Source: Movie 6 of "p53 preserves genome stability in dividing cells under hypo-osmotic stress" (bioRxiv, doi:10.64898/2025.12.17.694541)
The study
The authors culture human RPE-1 cells (hTERT-immortalized, near-diploid) in diluted media for up to three days and ask how lasting hypo-osmotic stress affects growth, division, the nucleus and the activity of p53.

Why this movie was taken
It is a drug test without osmotic stress. The cell is in iso-osmotic medium (Iso, 1:1 medium:PBS) with 10 µM Importazole (IPZ), an inhibitor of importin-β, which carries proteins into the nucleus. It was seeded on a fibronectin-coated circular micropattern (about 8000 µm²) so that it and any progeny can be tracked. Top panel: phase contrast overlaid with H2B-mScarlet (red, chromatin/nucleus). Bottom panel: p53RE (green), a nuclear-targeted mNeonGreen with a degron, driven by a p53 response element from the p21 promoter; it reports p53 transcriptional activity. 40× objective, one frame every 10 min for 72 h; clock printed in h:min:s. Scale bar 50 µm.

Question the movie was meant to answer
With importin-β inhibited in iso-osmotic medium, how do the cell's behaviour, nuclear size and p53 reporter signal behave over 72 h?

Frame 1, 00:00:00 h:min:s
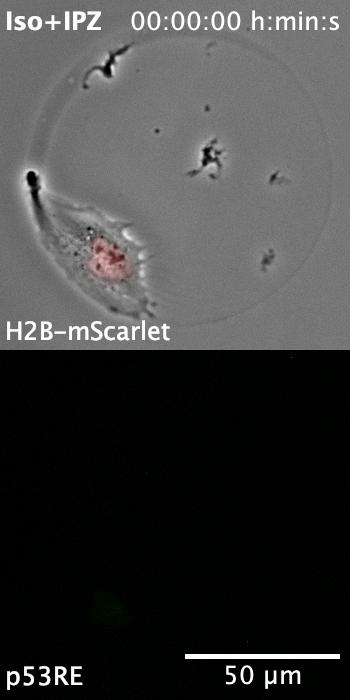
A single RPE-1 cell sits in interphase with low p53 output, while importin-β, one of its main nuclear import routes, is under drug challenge. Normally importin-β, often with importin-α, carries NLS-bearing proteins through nuclear pores, and RanGTP releases them inside; Importazole disrupts the Ran–importin-β interaction. Because imported proteins help set the nucleus's osmotic balance and supply its chromatin and lamina, weaker import could limit nuclear growth. It could also disturb mitosis, where Ran and importin-β help organize the spindle, and stress that stabilizes p53 would drive p21 and arrest the cycle. The p53 reporter's degron makes it follow recent transcription, but the reporter, and p53 itself, must also enter the nucleus, so a weak signal need not mean quiet p53.

The cell occupies only a small part of its fibronectin island, hugging the edge. It looks polarized and probably motile, with ruffles facing the free matrix and a narrow, phase-dense tail opposite. H2B-mScarlet marks one intact nucleus, roughly 12 µm across, with no condensed mitotic chromosomes; its dark patches are probably nucleoli. p53RE is barely detectable there, consistent with basal activity. This frame alone cannot show whether the drug has yet acted.

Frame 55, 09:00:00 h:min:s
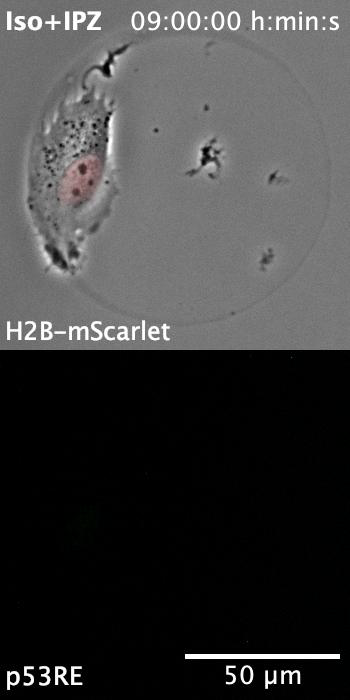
The cell stays in interphase and keeps patrolling its island. It reverses direction repeatedly: the end that was a tail is re-spread by 01:30, the cell returns along the rim by 04:30, and it moves back again by 07:30. Adhesion and actin-driven protrusion therefore still work under Importazole, and the non-adhesive border probably prompts the turns.

The H2B-marked nucleus becomes more oval and ends at about the projected area it started with, arguing against rapid nuclear shrinkage, though cell flattening could mask a volume change. Its irregular nucleolar patches resolve into about three round ones. Nucleolar fusion early in G1 could do this, but so could reduced rRNA synthesis under stress.

Dark granules accumulate around the nucleus, probably lysosomes or lipid droplets and possibly a stress response. The faint p53RE signal fades almost to background by 01:30 and stays there, so no p53 activation is evident. H2B-mScarlet, which p53 does not drive, loses about a third of its brightness over the same first hours. The nucleus has therefore probably flattened or left the focal plane, and the fading reporter cannot be read as falling p53 output or failing import.

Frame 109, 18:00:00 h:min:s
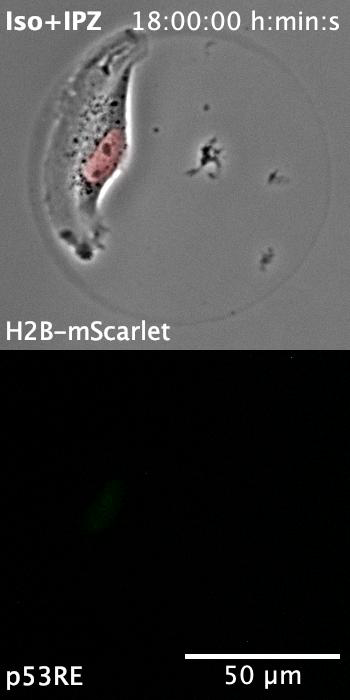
The cell's p53 reporter reappears but climbs only slightly above its starting level, and the cell remains a motile interphase cell, with no mitosis up to 18 h. p53RE emerges from background by 10:30, is clearest around 13:30 and holds a faint plateau to 18:00. H2B-mScarlet recovers over the same hours and then levels off too, so much of this return is probably optical: the nucleus narrows and elongates, stacking its contents, after the flatter or less focused phase before 09:00. Because the degron removes old reporter, the plateau still implies some ongoing transcription, at a near-basal rate rather than a p53 response. The signal fills the nucleus, so reporter import is not fully blocked, through either residual importin-β activity or another route.

The nucleus lies against the taut free edge, where actomyosin tension probably squeezes it, so its shape does not establish volume loss.

The cell travels along the rim, turns after about 13:30 and returns by 18:00, keeping its perinuclear granules. Its cytoskeleton remains able to repolarize.

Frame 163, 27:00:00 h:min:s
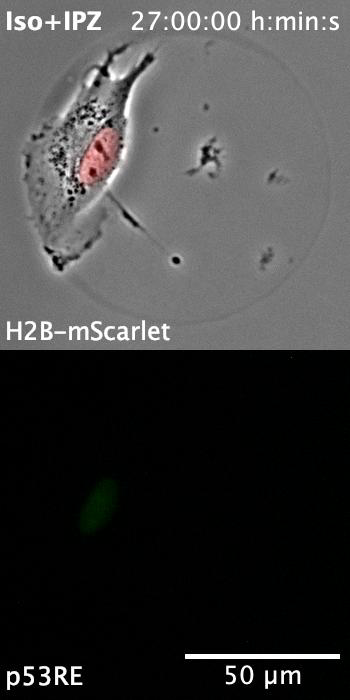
The cell remains in interphase, and its p53 output edges upward. RPE-1 cells usually cycle in roughly a day, so no division by 27 h hints at a delay, although one cell cannot establish arrest. p53RE is dim through 22:30, when the nucleus is broad, then steps up at 23:00 and stays brighter to 27:00. H2B-mScarlet steps up at the same moment, so that jump is largely a change in nuclear thickness or focus. Over the whole interval, however, p53RE roughly doubles while H2B-mScarlet gains only about a third at similar nuclear area, so a modest rise in p53-driven transcription remains likely. The H2B gain itself would fit histone synthesis in S phase. The response is still weak.

The nucleus keeps its projected area, perhaps slightly larger, so any import block has not visibly shrunk it. Two prominent nucleoli persist.

The cell also makes another round trip along the rim, leaving adherent remnants at its first departure, and reverses between 22:30 and 24:00. By 25:30 its former tail is a thin strand anchored to the matrix, probably because adhesions there released more slowly than the body advanced. By 27:00 it has several competing protrusions, suggesting temporarily unsettled polarity.

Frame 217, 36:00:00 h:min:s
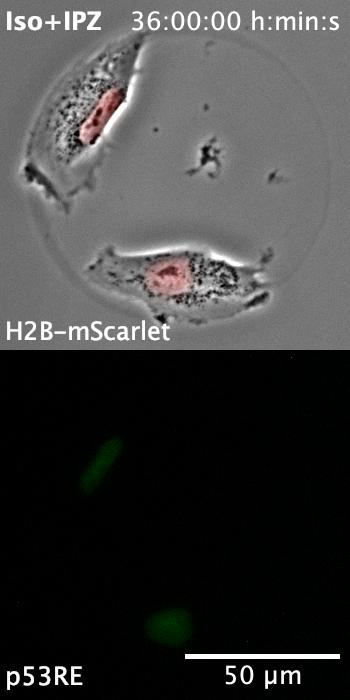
The cell completes a brisk, well-ordered mitosis and gives rise to two daughters, so the delay suggested earlier was not a permanent arrest. Its H2B-marked nucleus is one broad oval until 31:50. At 32:00 the chromatin turns granular and p53RE spills into the cytoplasm, marking nuclear envelope breakdown. The cell is rounded with a metaphase plate at 32:10–32:20, separates two compact chromosome masses at 32:30, and has two re-spreading daughters at 32:40. About 30 minutes from envelope breakdown to anaphase, with no lagging chromosomes visible, means Ran and importin-β function sufficed for the spindle, though small errors could fall between frames. The prolonged-mitosis signal that can arrest daughters through 53BP1, USP28 and p53 [PMC4946878] is therefore unlikely here.

By 32:50 p53RE is again confined to both nuclei, about 20 minutes after anaphase; some stayed with the chromosomes, but the rest must have been re-imported or destroyed. Small nucleolar patches merge over the next hours, fitting early G1. The daughters stay joined by a narrow neck at 33:00 and are apart by 34:10. Their nuclei expand from under 100 µm² at 33:20; the lower one reaches about 130 µm² by 36:00, against about 165 µm² in the mother, while its sister's stays a narrow rod along the taut cell edge.

p53RE rises modestly from about 35:00, more clearly in the lower daughter. Strong activation is still absent, and both cells migrate.

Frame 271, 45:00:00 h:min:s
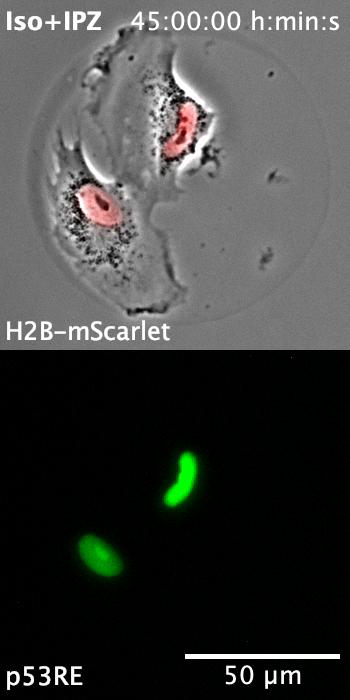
Both daughters now switch on a clear p53 response, unlike their mother's weak output. p53RE climbs in both nuclei from 36:00 through 42:00, far beyond any change in H2B-mScarlet: relative to H2B it rises roughly threefold or more in each, so this is not nuclear thickness. The daughter that had the elongated nucleus after division draws ahead from about 39:00 and is far brighter by 45:00. Because the degron removes old reporter, this probably reflects rising p53-driven transcription, and such strong nuclear filling shows substantial reporter import despite Importazole. A shared response may reflect stress inherited from the mother's long cycle: in glucose-starved RPE-1 cells, slow mothers pass p21 to daughters that then tend not to cycle [PMC10359942]. Continuing drug stress could also act on both.

In the brighter daughter, the nucleus bends and narrows at 45:00 while H2B-mScarlet also brightens, so thickening or compaction adds to its last jump.

The nuclei grow unequally. The rod-shaped one spreads to about 160 µm² by 41:00–42:00, close to the mother's, but its sister's falls back from about 140 µm² at 37:00 to about 110 µm², so post-mitotic expansion there has stalled.

Both cells remain in interphase and motile, re-joining by 36:40, separating after 39:00 and meeting again by 45:00. p53 activation has not impaired migration, and arrest remains unproven.

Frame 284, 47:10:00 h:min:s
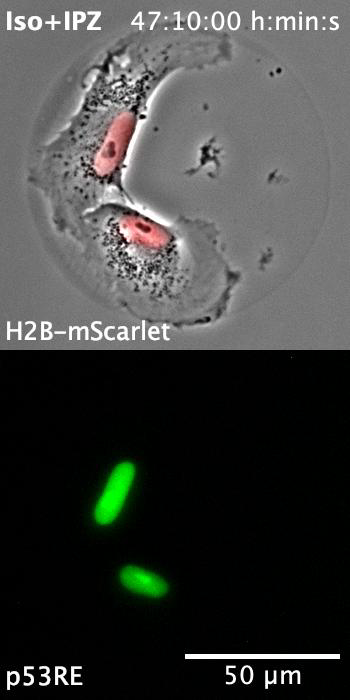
The bent nucleus springs back, showing that much of the 45:00 p53RE jump came from shape, as suspected. By 45:40 it has straightened into a longer rod, while p53RE and H2B-mScarlet both dim, as expected when the same contents spread over a larger projected area. The deformation was therefore reversible, probably imposed by cytoskeletal tension at the free edge. p53RE then climbs again by about a third in both nuclei through 47:10, but H2B-mScarlet brightens by about the same fraction in each. A shared rise of this kind points mainly to thicker or better-focused nuclei. Within these two hours p53 output is high and close to steady, with at most a slight gain in the upper daughter.

In both nuclei, the reporter is brightest where H2B leaves nucleolar gaps, clearest in the lower daughter. Its basic nuclear-targeting sequence may bind nucleolar RNA, so these spots need not mark p53 activity.

The sisters press together until their nuclei nearly touch around 46:30–46:50. They then draw apart, with protrusions extending in opposite directions around the rim. This resembles contact inhibition of locomotion, so they can still sense contact and repolarize. Neither enters mitosis.

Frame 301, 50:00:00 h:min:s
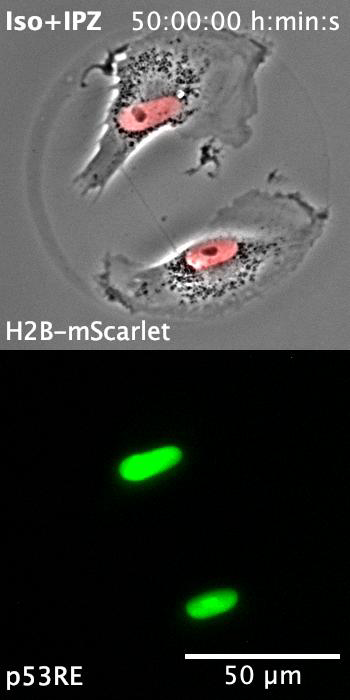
Both daughters hold a strong p53 output, and the dimmer one gains a little. p53RE in the upper daughter approaches display saturation by about 47:20–48:00, dips slightly around 48:40 and returns to a nearly uniform, saturated fill by 49:30–50:00. H2B-mScarlet dips and brightens with it, so this swing is mostly thickness or focus, and saturation hides any further transcriptional rise. In the lower daughter p53RE increases after 49:00 as the nucleus narrows and H2B-mScarlet also brightens, but p53RE outruns H2B by roughly 15%. A small part of its gain is therefore probably transcriptional. The sisters differ in p53 timing or strength; reporter import evidently continues in both.

The lower nucleus still projects only about 105 µm², little more than just after division, while the upper one is near 150 µm². Incomplete expansion concentrates the reporter in the smaller nucleus, yet the larger one is brighter, so size alone does not set the signal.

The upper daughter first advances along the rim, then reverses by 48:10, collapsing its old front into a thin tail that is reabsorbed by 49:00. This brings it back against its sister, but they part by 49:30 and protrude away from each other, again consistent with contact inhibition of locomotion. A fine strand still links them, probably a membrane tether pulled from their contact. Neither enters mitosis, about 17 h after their birth, too early to establish arrest.

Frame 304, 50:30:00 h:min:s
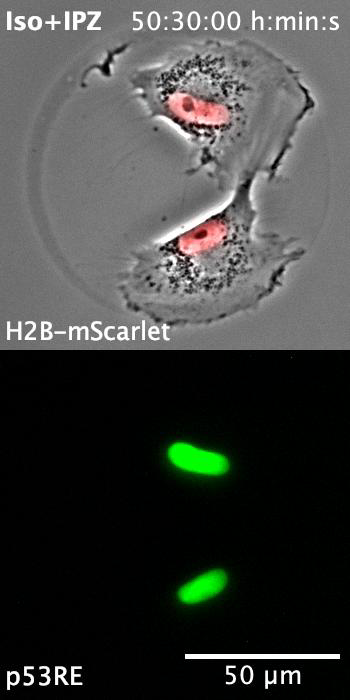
The sisters meet again, this time front to front, and the lower one gives way, the clearest sign yet of contact inhibition of locomotion. The upper daughter's lamella advances around the rim and reaches its sister's protrusion by 50:20. By 50:30 the lower daughter has collapsed that protrusion into a narrow, dense neck still touching the upper cell, while a lobe first seen at 50:20 spreads into a broad lamella along the lower rim. Contact probably suppresses Rac-driven actin growth and raises contractility locally, freeing protrusion elsewhere. The upper daughter also pulls in its old tail, and the strand linking them is no longer visible.

The upper nucleus bends and swings round as its cell reorients, consistent with cytoskeletal forces turning it. Its p53RE remains near display saturation, so further increases would be hidden. The lower nucleus brightens by 50:30 after a slight dip, but H2B-mScarlet dips and recovers with it and the nucleus is not smaller, so this brief change reflects thickness or focus more than p53 transcription. Both remain in interphase.

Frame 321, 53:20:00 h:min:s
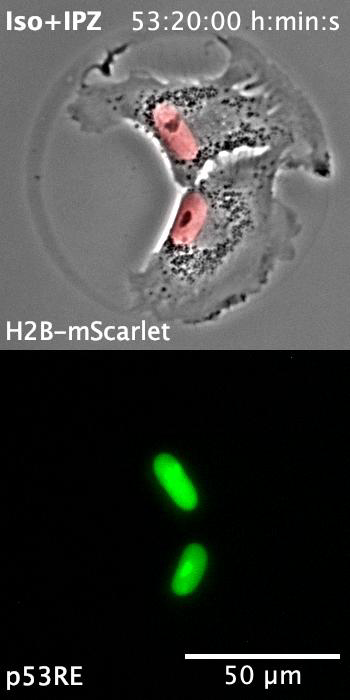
The p53 response levels off, and the sisters settle into a lasting contact. In the lower nucleus, p53RE drops by 51:00 as the nucleus broadens, so its 50:30 brightening was mainly a shape effect. It then holds fairly steady, brightest in the H2B-poor nucleolar gap. The upper nucleus stays brighter and just leaves saturation by 53:20, without obvious enlargement. Because the degron clears old reporter, sustained signal implies p53-driven transcription still roughly balances reporter loss. Neither nucleus visibly shrinks or enters mitosis about 20 h after birth, so arrest is plausible but unproven.

The sisters no longer simply repel: they stay joined, with competing lamellae at 51:30–52:00 giving way to a shared seam by 52:50. Contact inhibition therefore looks weaker than I suggested; cadherin adhesion, or confinement, may be holding them together. Both nuclei lie along the concave free edges, probably taut actomyosin arcs. By 53:20 the upper cell is extending along the upper rim while its opposite end narrows, so it still repolarizes.

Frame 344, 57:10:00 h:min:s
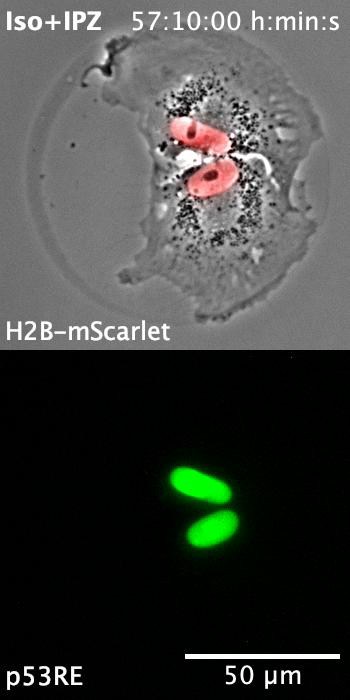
The sisters now move as a coupled pair while their p53 output stays high and, beneath large brightness swings, nearly level. From 54:40 to 55:20 they spread into the bare matrix beyond their concave free edges, leaving adherent scraps on the opposite side. They then reverse and are back across the island by 56:30, still joined at the seam. As the concave edges fill in, both nuclei swing round to lie along the shared contact, supporting the idea that tension at those edges had aligned them.

p53RE weakens in both nuclei, most clearly in the upper one by 55:20–56:00, exposing its nucleolar signal. It stays subdued until 57:00, then jumps in both nuclei within a single ten-minute step. H2B-mScarlet weakens with it and jumps at the same step by about 30% in each nucleus, the same fraction as p53RE in the unsaturated lower one. A transcriptional pulse would not brighten histone, and projected area hardly changes. A change in focus or illumination, or sudden thickening of both nuclei, therefore explains the jump better.

Roughly 24 h after birth neither sister has divided, strengthening the case for a p53-linked delay without proving arrest.

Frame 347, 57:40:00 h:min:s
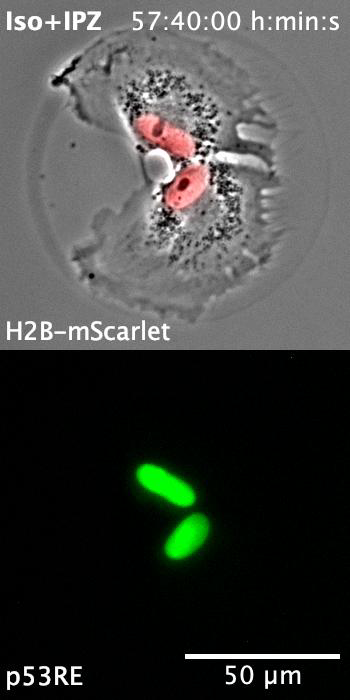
The sisters reverse again as a joined pair, each driving a lamella into bare matrix. The lower cell spreads a broad ruffling front by 57:20–57:30 and the upper extends along its rim, while their shared rear retreats into ribs and fine strands by 57:40, probably retraction fibres on adhesions slow to release. Both fronts point the same general way but spread apart, leaving a concave free edge that indents at the seam. The nuclei pivot into a wider V along its two arms, again fitting alignment by actomyosin tension. A phase-bright rounded body swells at the seam, perhaps a bleb squeezed out by contraction or a fluid-filled gap.

p53RE stays high in both nuclei as they turn, and so does H2B-mScarlet. The 57:10 step therefore lasted, but because it persists in both reporters it fits a lasting shift in focus, illumination or nuclear height rather than a p53 pulse. The upper nucleus is near display saturation, so further transcription there would be hidden. Neither nucleus enters mitosis.

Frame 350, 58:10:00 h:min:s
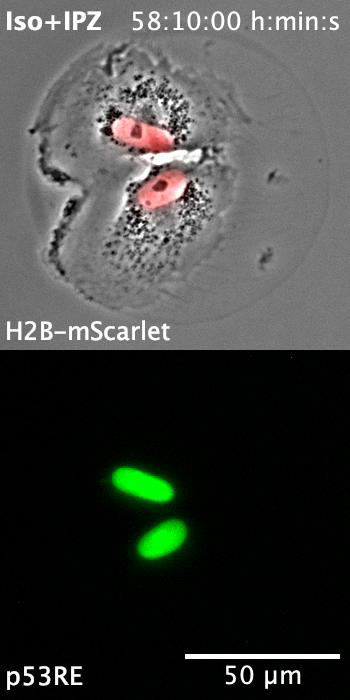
The joined sisters close the bare gap between their fronts while letting go behind. Each lamella advances along the rim and into the indentation, and by 58:10 the two meet at a small notch, edged by dense ruffles where actin probably lifts the membrane. At the rear, ribs still hold at 57:50 but release by 58:00, leaving adherent scraps. Their fronts converge without an immediate collapse, again fitting a weakened contact inhibition.

As the concave edge disappears, both nuclei swing toward the line of the shared seam, the reverse of their earlier opening into a V and further support for edge tension orienting them. The rounded body at the seam flattens into an arc by 57:50, then a bright ridge between the cells, so a persistent bleb is unlikely; a thick, folded contact margin or narrow cleft fits better.

p53RE stays near display saturation in the upper nucleus, while the lower one dips slightly and recovers. With little size change and no mitosis, p53 output appears sustained.

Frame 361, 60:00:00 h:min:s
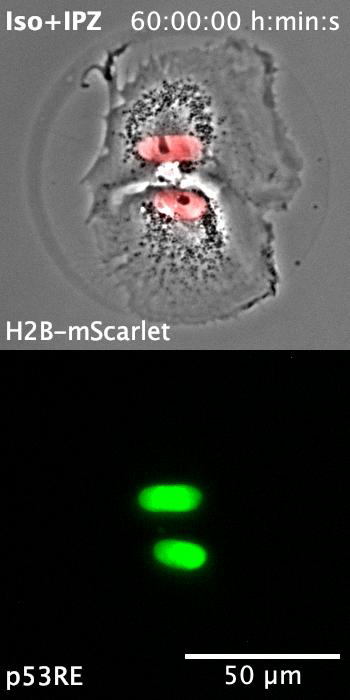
The joined sisters complete another reversal, with both cells again choosing the same direction. Their old fronts fill the rim by 58:30. New lamellae then emerge on either side of the seam, leaving the shared rear as a pointed tip at 58:50–59:00. By 59:20 the upper cell has spread a broad sheet past that tip, and the lower follows. The former front retracts into a concave edge with a dense tether by 60:00. The turn probably begins when the fronts run out of fibronectin, with actin growth shifting to the free side while the junction holds.

The nuclei swing to lie side by side at 58:30, then pivot separately. At 59:00 the upper one follows the seam and crosses the direction of its nearest free edge, so edge tension alone, which I had favoured, cannot explain its orientation.

p53RE remains high, near saturation in the upper nucleus, while the lower dips around 59:20 as it broadens, then partly recovers. Neither has divided about 27 h after birth, consistent with a sustained p53-linked delay.

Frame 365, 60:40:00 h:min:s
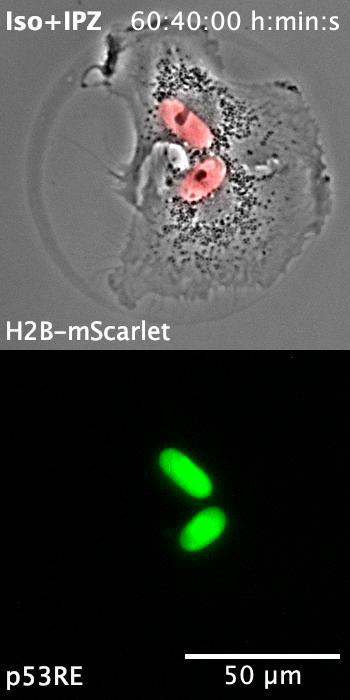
The joined sisters complete their advance to the rim, still turning as one unit. The notch between their lamellae closes from 60:20 to 60:40, and the rear retreats into a deeper concave edge, leaving retraction fibres where the seam ends and the dense tether still holding. The upper cell also loses ground along the upper rim, so its effort is probably shifting toward the shared front.

The upper nucleus starts tilting by 60:10 and the lower follows, until they form a V pointing toward the front, each arm roughly parallel to its cell's rear edge. This again fits tension along that edge, although a drag on the seam could help. Perinuclear granules shift ahead of the nuclei, as expected if actomyosin flow holds nuclei rearward. The bright seam mostly flattens in front and gathers into a curled fold behind, supporting a folded contact margin.

p53RE stays high in both; the lower nucleus brightens modestly to near saturation, too little to separate transcription from thickening. Neither enters mitosis.

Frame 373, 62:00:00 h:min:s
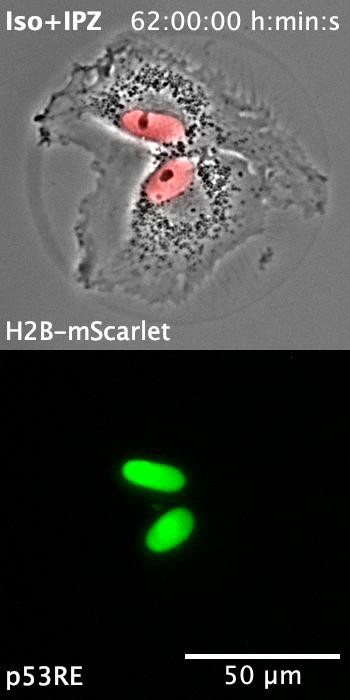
The joined sisters reach the rim, then reverse again, turning the rear they had just retracted into a new front. Their shared lamella fills the rim by 61:20, including the upper rim, so the upper cell's loss of ground there was temporary. By 61:50 the lower cell pushes a broad lamella out of the concave edge. By 62:00 the old front has shrunk to a pointed tail with retraction fibres on both flanks and an adherent scrap. That edge has probably switched from actomyosin contraction to Rac-driven actin growth once the front ran out of fibronectin.

The nuclei come nearly parallel by 61:10, then shift toward the new front; the upper one again lies along its cell's free edge.

p53RE stays near saturation in both nuclei without clear shrinkage, and the cytoplasm stays almost dark, so reporter import evidently keeps pace with synthesis despite Importazole. The faint speck near the seam may be autofluorescent. Neither sister has divided about 29 h after birth, longer than a typical RPE-1 cycle.

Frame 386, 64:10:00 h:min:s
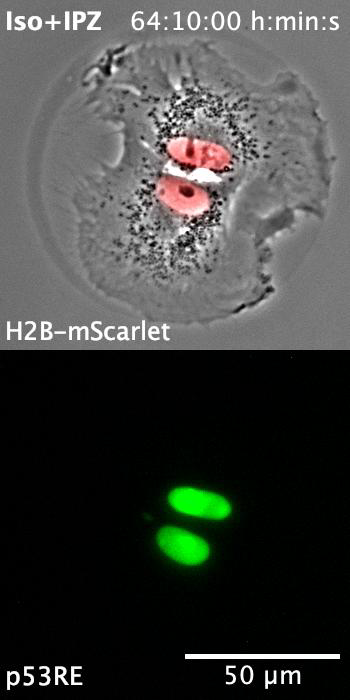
The joined sisters run through another full reversal in about two hours, and this time the upper cell leads. Their shared lamella fills the concave edge and reaches the rim by 63:00. The old tail persists until then, but is gone by 63:30. Before it has let go, the upper cell starts a new lobe beside it, which ruffles along the rim and spreads into bare matrix by 63:50. The lower cell follows, leaving a notch between the two fronts at 64:10, while the opposite edge begins to retract near the seam. The new front therefore starts before the old rear has fully released.

The nuclei swing parallel and press toward the seam by 63:30, when neither cell has a deep concave edge. The contact, or crowding there, probably orients them once edge tension eases. The thick bright seam still suggests a folded margin.

p53RE stays near saturation in the upper nucleus, with its leading end dimmer at 64:10; the lower dips slightly as the nuclei move apart, probably a thickness or focus effect. Neither has divided about 31 h after birth, so sustained p53-linked delay remains likely.

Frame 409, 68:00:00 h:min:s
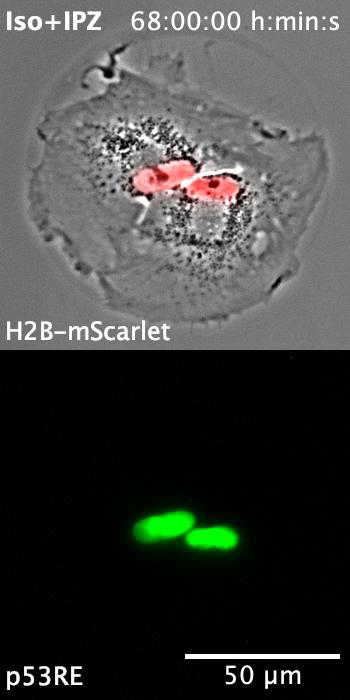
The sisters give up moving together and begin to circle one another. By 64:50 the lower cell pushes a lobe into the gap behind the shared front, but by 65:30 that side is again a deep concave edge. A renewed lamella fills it from 66:00 to 66:40 while the opposite side retracts. The lower cell then protrudes the other way, so by 66:40–67:20 they have opposing fronts. Their nuclei slide past each other, from stacked to nearly end to end by 68:00, and the seam bends into an S. This resembles the "yin-yang" rotation of other confined cell pairs, probably with each front-rear axis biased along the curved junction; sustained rotation remains to be seen.

p53RE dips in both nuclei around 65:30–66:30, leaving saturation in the upper one and exposing its nucleolar band, then returns to near saturation by 67:30–68:00. The lower nucleus narrows as it recovers and its H2B-mScarlet brightens, so compression probably explains much of that rise. Because both nuclei dip together and recover within about two hours, this does not show p53 switching off. Neither sister has divided about 35 h after birth, reinforcing a prolonged p53-linked delay.

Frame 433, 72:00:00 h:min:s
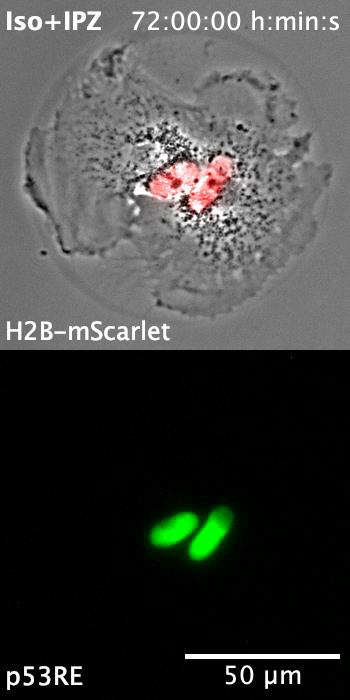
The sisters sustain the rotation suspected at 68:00, exchanging places by 72:00. Their nuclei lie side by side at 69:20, then travel round each other in a constant direction, making about half a turn in four hours. Their fronts fill the rim around 70:00; by 72:00 each cell has a leading lamella facing a bare gap behind its sister, a pinwheel arrangement. The junction probably couples their opposing polarities, letting both keep advancing on a confined island.

p53RE stays high in both nuclei, at or near saturation apart from a dip in the formerly lower cell's around 71:00, whose outer half dims. Given the degron, this implies continued reporter production and nuclear import, although further increases would be hidden. The dim tip of the formerly upper cell's nucleus turns with it and probably marks a thinner end.

The nuclei press together and partly overlap as they pass, so their narrow outlines here do not establish shrinkage. Neither sister has visibly divided about 39 h after birth. Under Importazole, this lineage divided once, then developed a p53-associated delay; lasting arrest, and the drug as its cause, remain unproven.

